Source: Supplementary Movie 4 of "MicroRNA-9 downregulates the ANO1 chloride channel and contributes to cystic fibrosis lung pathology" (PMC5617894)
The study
The authors work on ANO1, a calcium-activated chloride channel of airway epithelial cells, and on the microRNA miR-9. They use a target site blocker (TSB), an oligonucleotide designed to cover the miR-9 site in the ANO1 mRNA, and test what it does in cystic fibrosis (CF) cells and mice.

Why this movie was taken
It is the control of a wound assay. Primary human bronchial epithelial cells from CF patients (F508del/F508del) were given a negative-control oligonucleotide (TSB control). The wound was made with a tip frozen in liquid nitrogen. A companion movie shows cells given the ANO1 TSB. Single greyscale panel; no fluorescent marker is described. Axiovert 200 microscope, chamber at 37 °C with 5% CO2; one image every 10 min for about 4 h (printed clock 00:00 to about 04:10). Scale bar 100 µm. No structure is labelled in the frames.

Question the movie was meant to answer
What do the cells around the wound do over about 4 h with the control oligonucleotide, and how fast, if at all, do the wound edges move?

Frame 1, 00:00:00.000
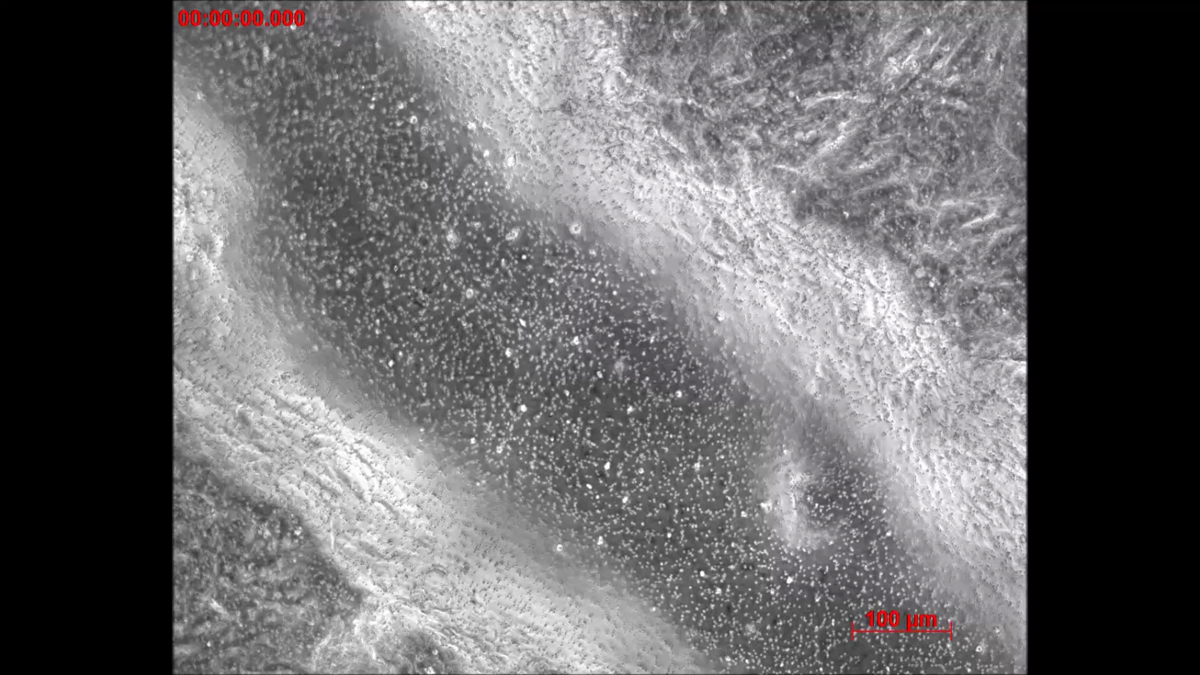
This is a wounded human airway epithelium, grown from bronchial cells of CF patients. In the bronchus, basal, secretory and ciliated cells form a tight sheet that moves ions and water and clears mucus. After injury, cells at the margin normally flatten, extend lamellipodia and crawl over the exposed substrate, pulling followers through their junctions; proliferation contributes later. F508del impairs CFTR, and CF epithelia have been reported to repair slowly. ANO1 offers another route for chloride and has been linked to migration. Here the control oligonucleotide should leave miR-9's hold on ANO1 intact, so the movie gives the baseline repair speed.

At time zero, freezing has left a strip roughly 250 µm wide with no recognisable cell sheet. Its dense, evenly sized specks are probably pores of a culture filter, with a few larger bodies that may be debris or detached cells. Dense, ridged epithelium survives on both sides. Between it and the strip lie bright bands where the specks still show through, suggesting thin cells, freeze-damaged remnants or a sloping margin; phase-contrast halo may add to the brightness. The true front of living cells is therefore uncertain, and no lamellipodia can be identified. A single frame cannot show whether either margin is moving.

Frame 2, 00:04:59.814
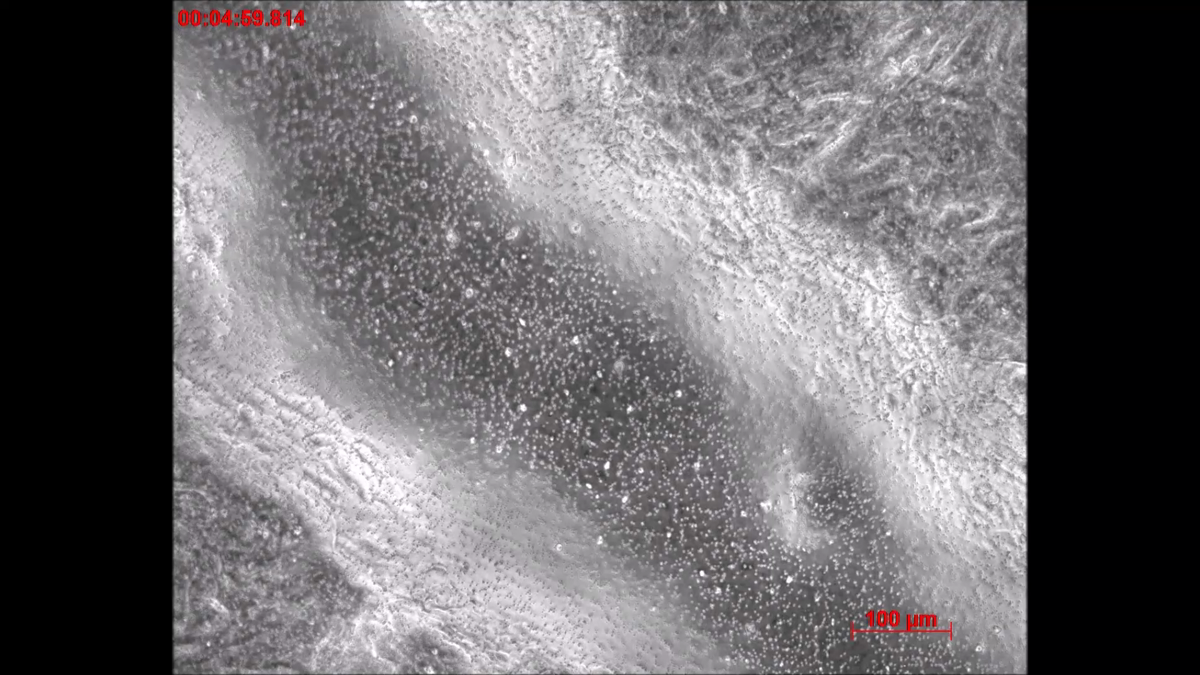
The epithelial sheet barely moves in the first 5 minutes: the dense, ridged cells on both sides shift just under 1 µm toward the wound while the filter stays fixed, too little to call repair yet. The bright bands spread inward much faster, by roughly 35–50 µm at the lower end of the lower-left side and by about 5–25 µm elsewhere. That is up to several µm per minute, whereas epithelial sheets elsewhere usually crawl at tens of µm per hour or less, so whole-cell migration is unlikely.

The specks and larger bodies stay fixed as the band passes over them, and the specks only turn from bright to dark. Cells sweeping forward would probably have displaced some loose bodies. The border is also diffuse, without ruffles or cell outlines. A liquid film changing its curvature as the frozen area rewarms and rewets could alter phase contrast this way. Very thin, fast-spreading lamellae remain possible. The bands are therefore a weaker guide to the cell margin than the earlier note allowed, and their narrowing of the strip should not yet be counted as repair.

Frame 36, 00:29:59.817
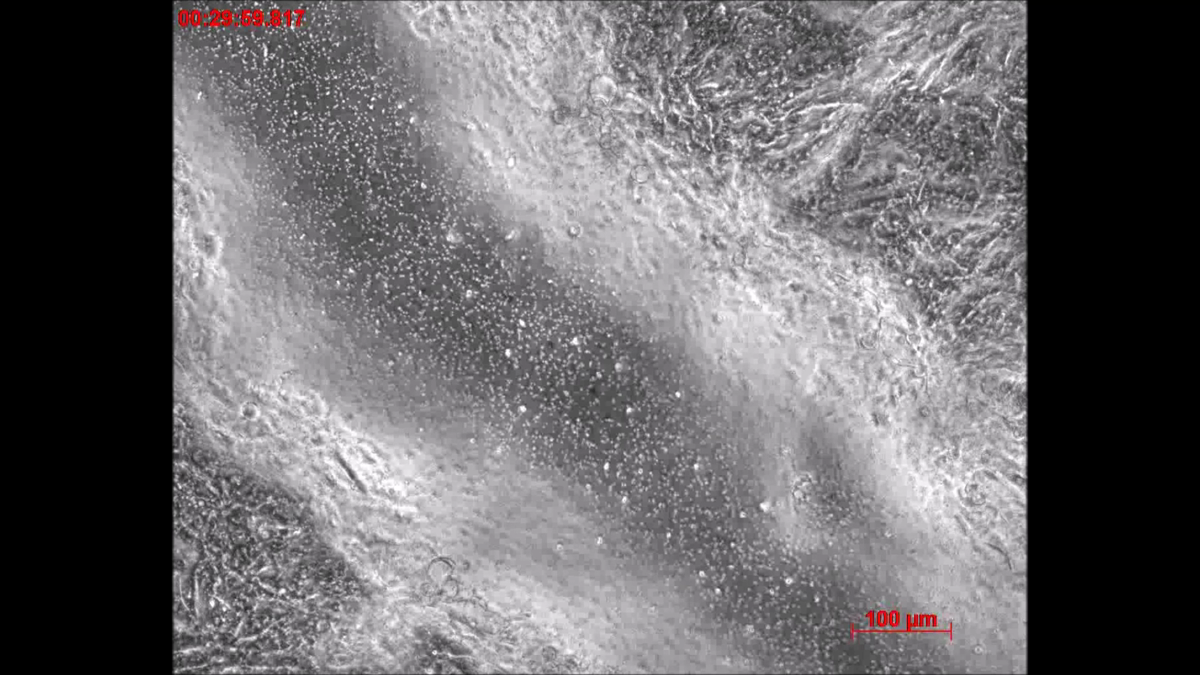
The surviving epithelium is already closing in on the wound half an hour after injury. Over these 25 minutes the dense, ridged tissue on both sides shifts about 8–9 µm inward while bodies on the filter stay fixed, so the stage has not drifted. That is roughly 20 µm per hour, a pace suited to collective crawling, although swelling of freeze-damaged tissue could contribute. On the upper side, tissue near the border moves about twice as far as tissue some 200 µm behind it, as if pull from the margin is only beginning to reach deeper rows. No lamellipodia or leading cells can be picked out in the strip.

Where ridged tissue meets the pale bands, clear round bodies up to about 25 µm across stand out by 15–25 minutes. They may be membrane blebs or swollen, dying cells: ice crystals and thawing can breach the membrane and detach it from the actin cortex. At least one had a faint outline in the same place from the start, so sharper focus may simply have revealed them.

The bands creep in by up to about 40 µm more, much more slowly than at first. This decelerating, diffuse spread over stationary specks still fits fluid settling better than crawling cells.

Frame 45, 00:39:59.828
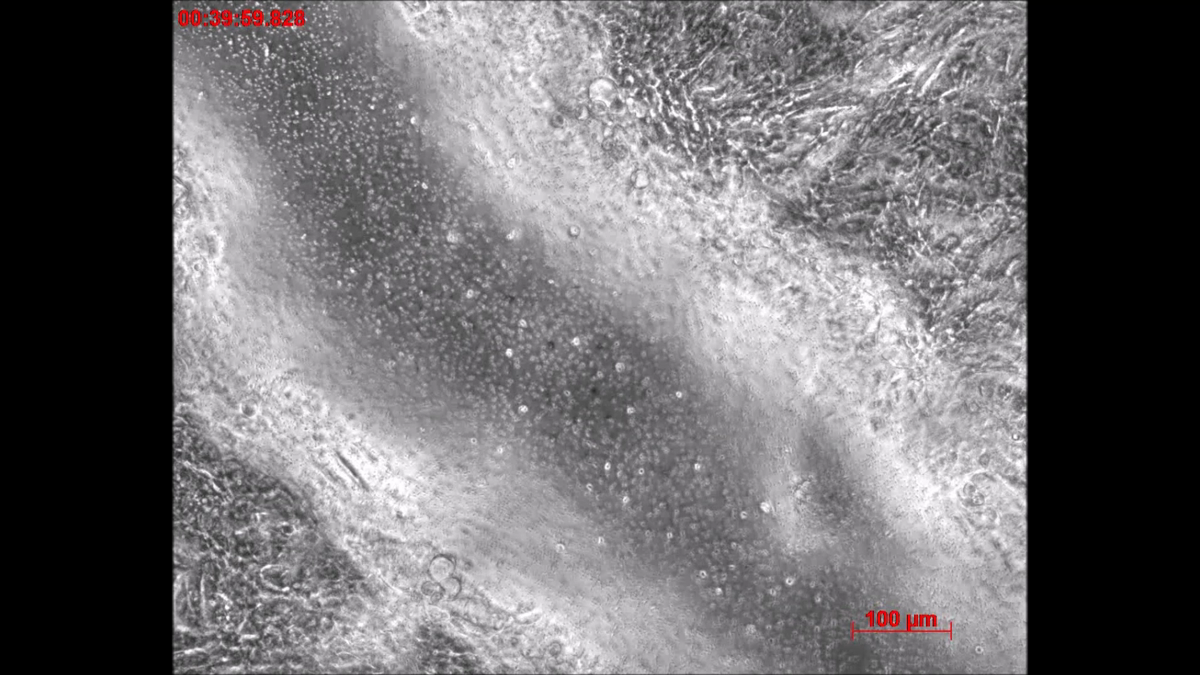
The epithelium keeps creeping inward, by about 3–4 µm on each side in these 10 minutes, or roughly 20 µm per hour, while bodies on the filter stay fixed. Ridges and clefts along both borders keep their arrangement as they move, so the sheets travel as cohesive blocks, probably pulled by hidden basal traction. No lamellipodia enter the strip, and frozen remnants may stand between the live cells and the bare substrate.

The bands no longer follow the same course. Their inward spread has stopped, and the lobe at the lower end of the lower-left side begins to draw back by about 5–15 µm even as the tissue behind it advances. A film of fluid redistributing could do this; a crawling cell front would be unlikely to retreat while its followers move forward.

The specks blur together into soft rings while the ridged tissue sharpens, so the focal plane has shifted. This supports the specks being a layer of the filter, at a different depth from the cells. The round border bodies look crisper, which fits objects brought into focus rather than active swelling, so they may be remnants or blebs carried with the tissue.

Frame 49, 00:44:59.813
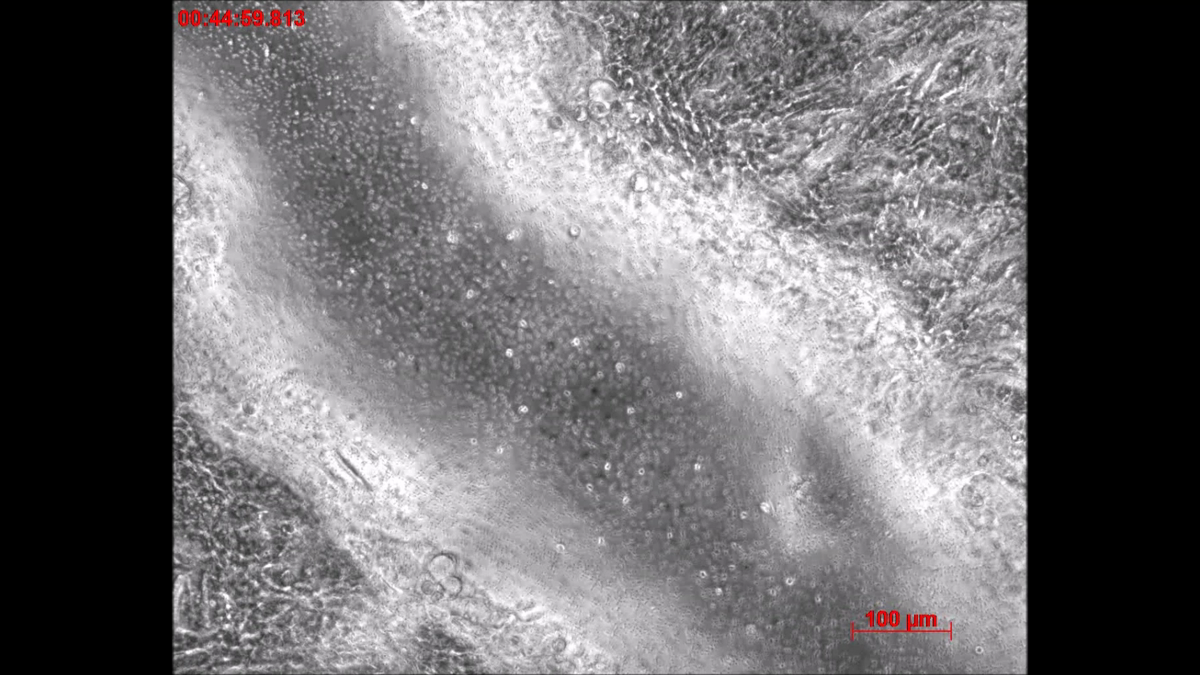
The epithelium advances by about 1.5 µm on each side in five minutes, close to 20 µm per hour, so the slow inward movement continues without a burst. Dense, ridged cells and the clefts between them keep their arrangement, and no lamellipodia or leading cells appear in the strip. A displacement this small means little alone, but it follows the same course on both sides while the filter stays fixed.

The lower-left band draws back again, by roughly 5–15 µm along its lower half, so bands and tissue are now clearly moving in different directions there.

The pale zone beside the surviving sheet brightens, and several round bodies there gain sharper rims. Because this happens along much of the border at once, a further small focus or phase-contrast change explains it better than new blebbing. It adds to the case that these bodies are mostly freeze damage riding on the tissue, though whether the cells around them are alive cannot be told from contrast alone.

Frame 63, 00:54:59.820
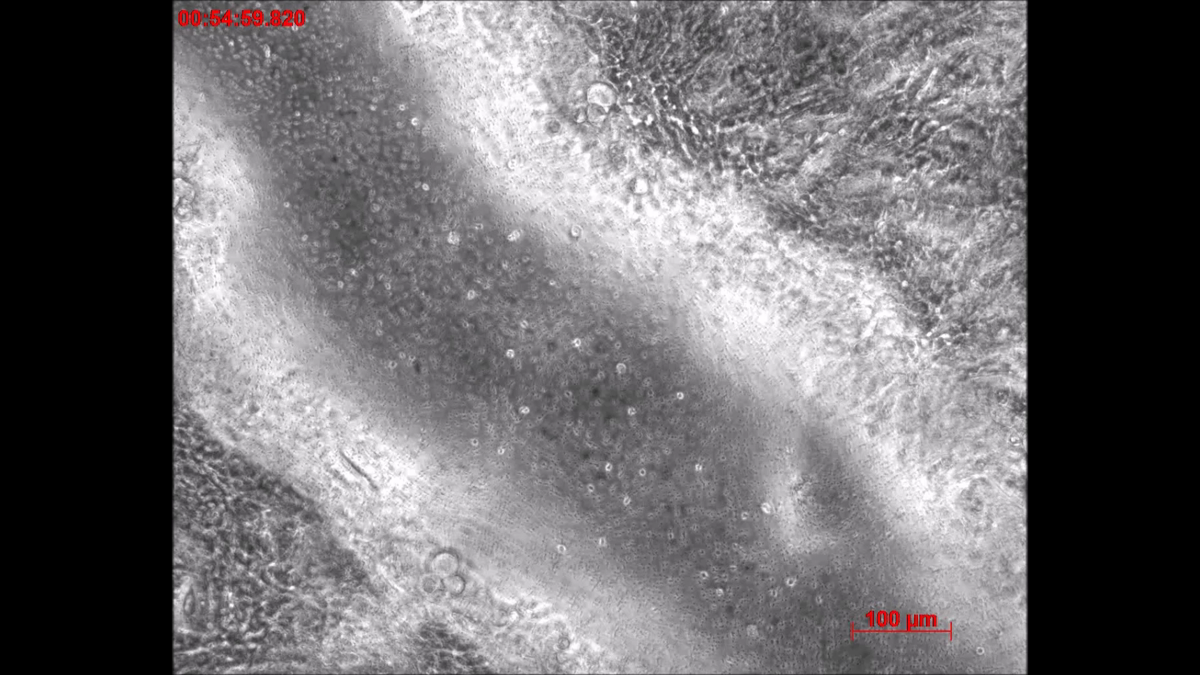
The surviving epithelium advances about 3 µm on both sides in these 10 minutes, again near 20 µm per hour. Since injury the ridged tissue has moved roughly 13–20 µm inward on each side, about a cell diameter, so repair movement began early and steadily, without a long preparatory lag. Ridges, clefts and dark corners keep their arrangement, and tissue some 200 µm behind the border moves nearly as fast, which suggests that junctions or a shared basal layer link many rows. No lamellipodia or leading cells are visible in the strip; the cells doing the pulling are probably hidden under the pale bands.

The bands' inner limits recede by about 3–10 µm over most of their length, opposite to the tissue, so the strip looks wider although the sheets have drawn closer. Fluid draining or levelling would explain this better than cells retracting.

Contrast also changes across the whole field: the filter specks soften into rings as the round border bodies gain brighter rims and centres. Focus explains this simultaneous change better than cells swelling or dying together.

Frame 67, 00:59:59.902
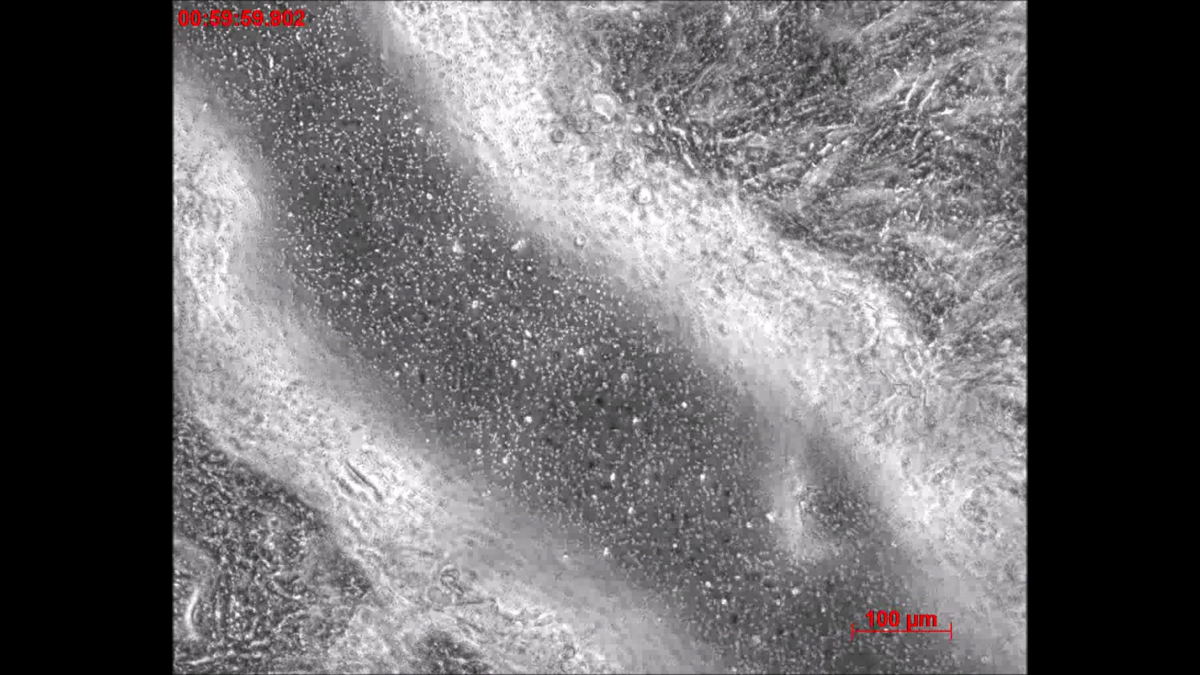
The epithelium's own movement is nearly masked here by a jump of the whole field: the sheet's ridges and dark corners, the round border bodies and the bodies lying in the strip all move together by roughly 10 µm. Once that shared shift is allowed for, dense tissue on both sides gains another 1–2 µm toward the wound, in line with its earlier pace, though refocusing makes this step less certain.

The focus has also dropped or been reset to the filter: its specks become sharp points just as the round border bodies lose their bright rims. That places these bodies at a different height, probably above the filter, and makes it likelier that their earlier sharpening was mostly focus, although some could have collapsed. Fine lines now appear in and beside the sheet, possibly cell edges or folds near its base.

This plane is where crawling cells should grip the substrate, yet the strip shows no lamellipodia or leading cells. The bands' inner limits lie a few µm farther back again, so very thin lamellae under them could still be missed but no front is spreading onto bare filter.

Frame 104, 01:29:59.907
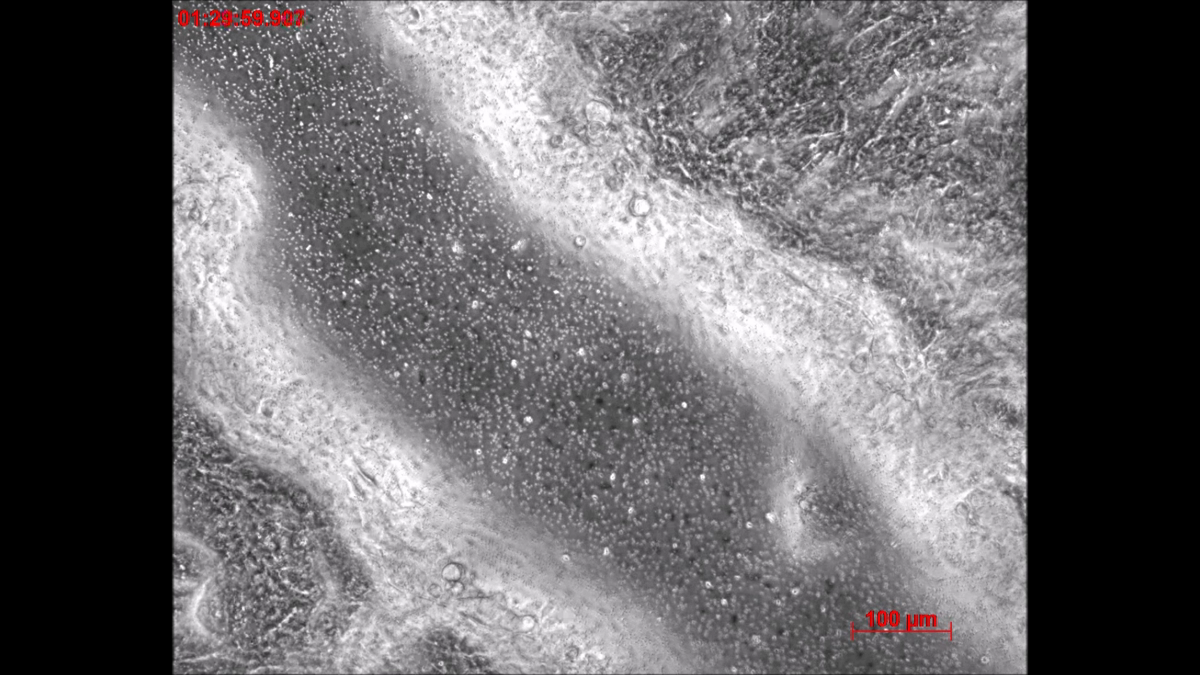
The surviving epithelium keeps advancing, and over 30 minutes the movement is plain on both sides. Round bodies beside the upper sheet are carried about 8–10 µm toward the wound at a steady pace, the ridged border follows, and the opposite sheet with its round body and slit-like fold moves in by about 7–8 µm, while bodies lying in the strip stay fixed. Opposing movement against a fixed filter rules out stage drift, and roughly 16 µm per hour suits collective crawling. Cut tension would be expected to pull the margins outward instead. Probably cells at the base are extending thin lamellae and pulling the tissue along, although none are visible. Tissue well behind the border moves almost as fast as the border, so many rows are advancing together.

The pale bands' inner limits do not advance; in places they slip back by several µm more, chiefly early in the interval and at the lower end of the lower-left side, so they do not mark the sheet's movement. The round border bodies ride with the tissue, and their renewed rims fit refocusing.

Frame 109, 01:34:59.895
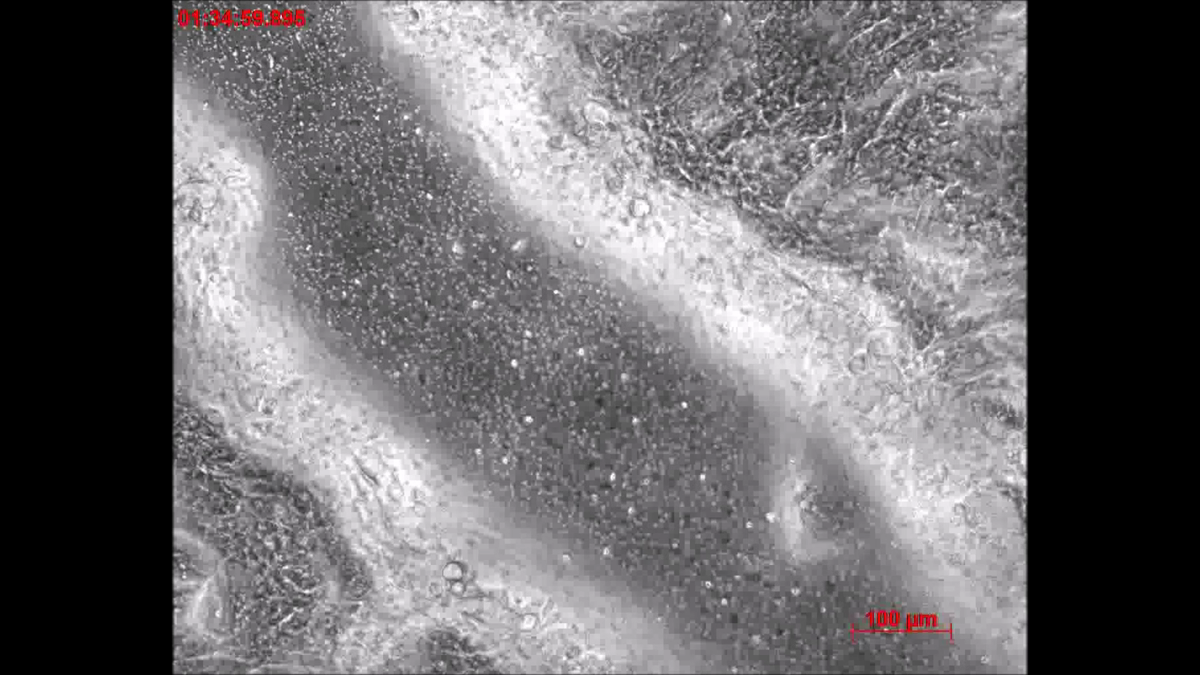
The epithelium gains about 1 µm on each side in these five minutes, a rate of roughly 11–15 µm per hour that matches the preceding half hour within error. The round bodies riding on both margins and the ridged borders behind them shift together by this small amount while bodies lying in the strip keep still, so the sheets continue to creep cohesively. There is no burst of movement, and no sudden recoil of the margin under tissue tension.

No lamellipodia or leading cells enter the strip, and the inner limits of the pale bands hold. The filter pores look fainter, especially under those bands, but fine detail is lost across the whole image at once through coarser video compression, so this should not be read as cells spreading over the filter.

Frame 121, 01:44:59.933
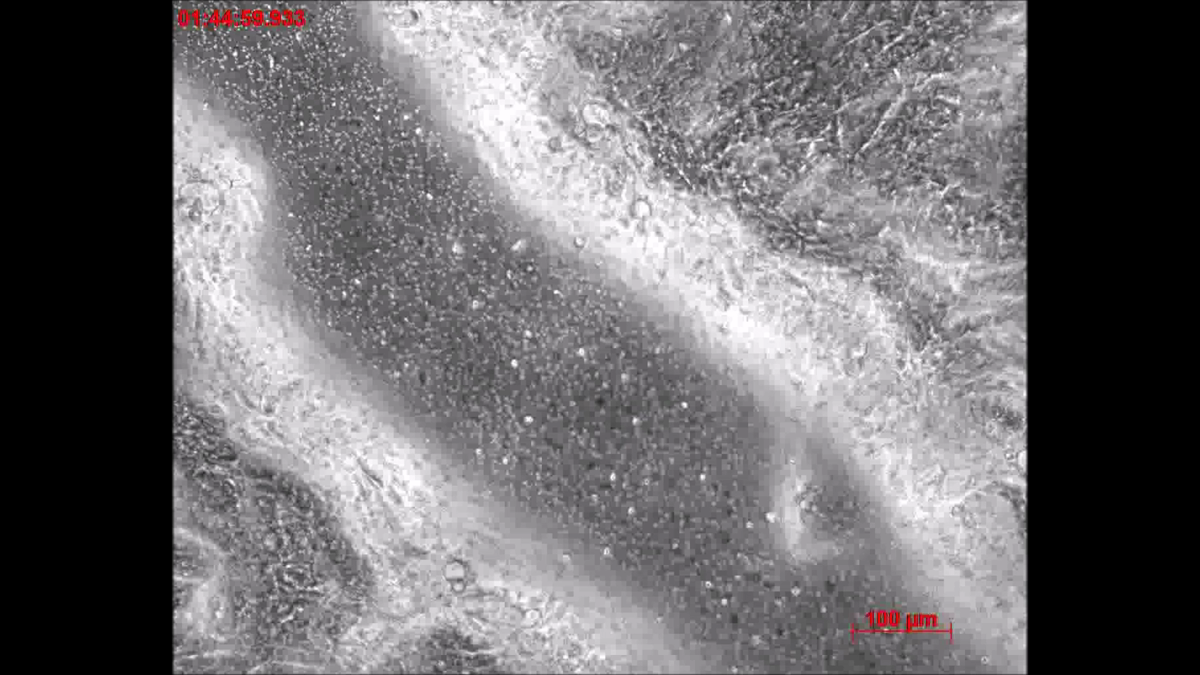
The epithelium advances about 2 µm on both sides in these ten minutes. Ridged tissue, dark corners and the best-defined round body beside the upper sheet all move slightly toward the wound against a fixed filter. At roughly 11–14 µm per hour the collective creep is perhaps a little slower than before, but it has not stopped, and the two margins keep similar speeds.

In the second five minutes, a pair of round bodies farther along that margin loses its outlines, and a small bright one by the opposite margin also fades. These may be freeze-damaged cells or blebs rupturing or detaching, but larger neighbours persist with softer rims and texture changes elsewhere in the sheet, so refocusing could explain much of it. The exposed filter gains no lamellipodia, and the inner limits of the pale bands hold over most of their length.

